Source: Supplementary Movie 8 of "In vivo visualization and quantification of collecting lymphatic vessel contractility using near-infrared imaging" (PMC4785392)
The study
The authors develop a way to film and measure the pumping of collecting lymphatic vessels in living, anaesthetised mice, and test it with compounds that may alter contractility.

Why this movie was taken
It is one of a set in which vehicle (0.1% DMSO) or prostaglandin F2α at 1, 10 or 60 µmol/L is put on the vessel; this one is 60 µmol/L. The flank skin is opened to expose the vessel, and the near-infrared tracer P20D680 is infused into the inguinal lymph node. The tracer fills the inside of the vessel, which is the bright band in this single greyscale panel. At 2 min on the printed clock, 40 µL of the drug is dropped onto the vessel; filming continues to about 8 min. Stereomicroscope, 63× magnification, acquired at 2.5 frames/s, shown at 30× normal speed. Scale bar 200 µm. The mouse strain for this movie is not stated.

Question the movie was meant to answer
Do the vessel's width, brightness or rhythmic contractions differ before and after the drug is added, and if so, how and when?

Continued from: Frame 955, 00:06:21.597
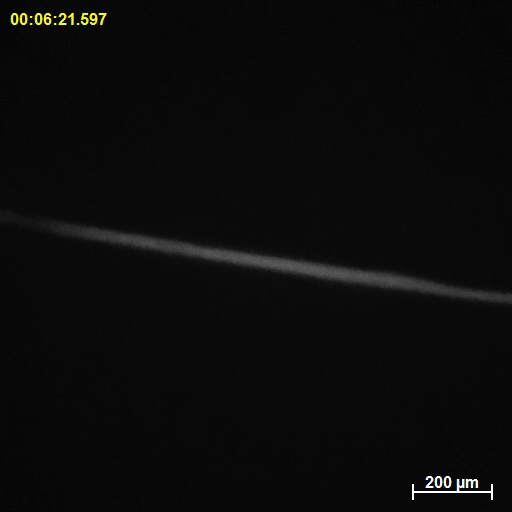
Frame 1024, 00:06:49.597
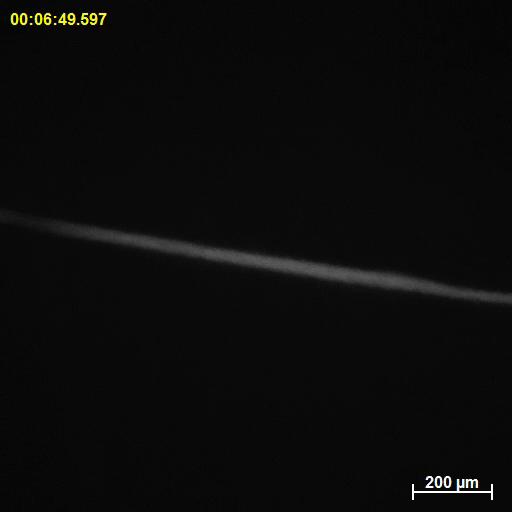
PGF2α still holds the lymphatic muscle constricted more than four and a half minutes after the drop, yet the segment now shows its clearest squeezes since the tone took hold. After 6:25 the mid-segment slims from about 42 to 36 µm, then fills to about 50 µm by 6:33.6, the widest it has been since the image sharpened. It then narrows to about 44 µm within 1.6 s, as fast as an undrugged squeeze, while tracer beyond the waist brightens. A second, smaller filling follows within about 4 s, and from 6:39 the lumen narrows again, to about 36 µm by 6:43, before refilling by 6:48.

The fast narrowing suggests that the clamped muscle retains phasic contraction, perhaps triggered when lymph stretches the wall. Elastic recoil after a pulse from a neighbour remains possible, because tracer still brightens as the segment fills and fades as it slims. The waist is bridged near 6:37-6:39 and again by 6:48, so some lymph probably moves on.

The quickening I raised last time was not sustained: rises fall near 6:31, 6:36 and 6:47, a close pair followed by a gap of 10-11 s. At a similar bright phase the mid-segment is just over 40 µm wide, as at 6:21, so tone has not eased.

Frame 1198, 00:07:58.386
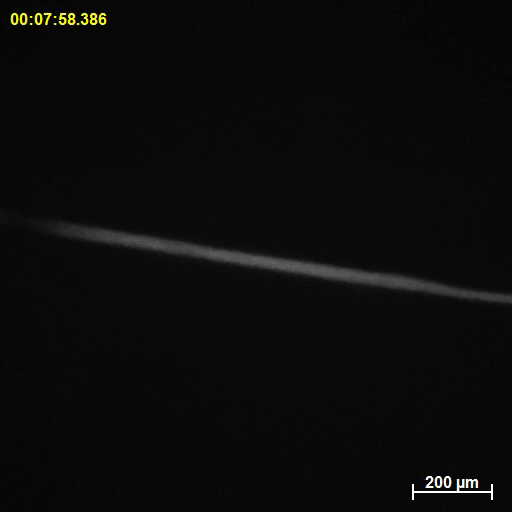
PGF2α still holds the lymphatic muscle in tonic constriction nearly six minutes after the drop, and the vessel shows no recovery of its resting calibre. Even at its fullest, the mid-segment is only about 40 µm wide, as at 6:49 and roughly half its undrugged diastolic width.

The rhythm persists, with rises near 6:57, 7:07, 7:17, 7:28, 7:39, 7:46 and 7:57, mostly 10-11 s apart with one early pulse, close to baseline. In the last cycle tracer is full until about 7:48.8, and the lumen holds its width until 7:51.2, then slims to about 32 µm within 3 s while the signal beyond the waist stops fading and briefly recovers. It stays narrow until about 7:56.8, then refills. Similar swings follow the pulses near 7:00, 7:20 and 7:30. A slow local contraction could make them, or passive run-off after lymph arrives from a neighbour; the movie cannot separate the two. The waist is not yet clearly bridged on this rise, so onward flow is unproven.

Overall, the lasting change is high tone with small, slow strokes at a rate near baseline. In the study's vehicle movie another vessel kept its width and went on beating after a similar drop, so the drop alone is an unlikely cause, though that is not this vessel.

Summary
This collecting lymphatic moves lymph by cycles of muscle contraction, with a presumed outlet valve at the dim waist. Before the drug it beats every 10-13 s, slowing slightly. Each squeeze takes about 1.6 s, followed by 3-4 s of refilling, which shows first at the far end, and a wide pause.

After the drop at about 2:00, the wall first fails to relax fully by 2:12.8. It then tightens in steps over about 30 s, while beats come every 4-6 s and each refill falls shorter. The mid-segment falls from about 86 µm to 50 µm by 2:50, then about 40 µm, without recovery to 7:58. PGF2α probably acts through calcium and Rho kinase.

The fast rhythm ends by about 3:00. Pulses then come about every 9 s until 4:12, slow to 10-14 s, and later scatter between about 6 and 14 s. Most show little squeeze, but from about 6:30 the segment swings visibly between full and slim.

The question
Width and rhythm differ clearly before and after the drop; the answer on brightness is partial. Comparing 0:00, 2:12.8, 5:14.4 and 7:58.4 shows sustained narrowing to about half the resting width. Rhythm quickens two- to threefold for under a minute, then returns near its original rate with more scatter. Normal strokes are lost.

Tracer falls to about 40% of its earlier peak, but the background also darkens abruptly at the drop and focus changes near 6:08, so brightness is not a clean measure of lymph content. In the study's vehicle movie a different vessel dims for some 20 s after the drop, then recovers its brightness, keeps its width and goes on beating at 5-6 per minute. The drop alone is therefore an unlikely cause. With 1 or 10 µmol/L PGF2α other vessels also narrow, partly recovering at 1, and keep clear squeezes. One vessel per condition is still thin evidence.

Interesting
First, width and brightness change their relation. Undrugged squeezes brighten the tracer, which peaks as refilling begins; constricted pulses brighten as the segment fills and fade as it slims. The segment may be a stiff conduit driven by a neighbour. Yet slimming is often accompanied by brightening beyond the waist, which suggests weak local squeezes. Moderately sure of the pattern, unsure of the cause; film adjacent segments together, with calcium imaging of the muscle.

Second, quickening fades within a minute while constriction persists, suggesting that pacemaking and tone are controlled separately. PGF2α may briefly depolarise the pacemaker, while Rho kinase holds the wall; in rat lymphatics ROCK sets tone without changing resting calcium [PMC3978029]. Fairly sure of the timing, unsure of the mechanism; test FP antagonists, Rho-kinase inhibitors and membrane-potential recording, with pressure fixed to remove stretch effects.

Third, larger width swings appear after about 6:30, including a narrowing within 1.6 s at 6:34, although width at full phase mostly stays near 40 µm. Some phasic contraction may be returning before tone relaxes, or inflow pressure may be rising. In the movie of a quiescent vessel given 60 µmol/L, narrowing is joined by new rhythmic squeezes, so high tone and phasic beating can coexist. Low to moderate confidence, since sharper focus helps reveal the swings; film longer, tracking wall edges with a membrane label and measuring inflow pressure.

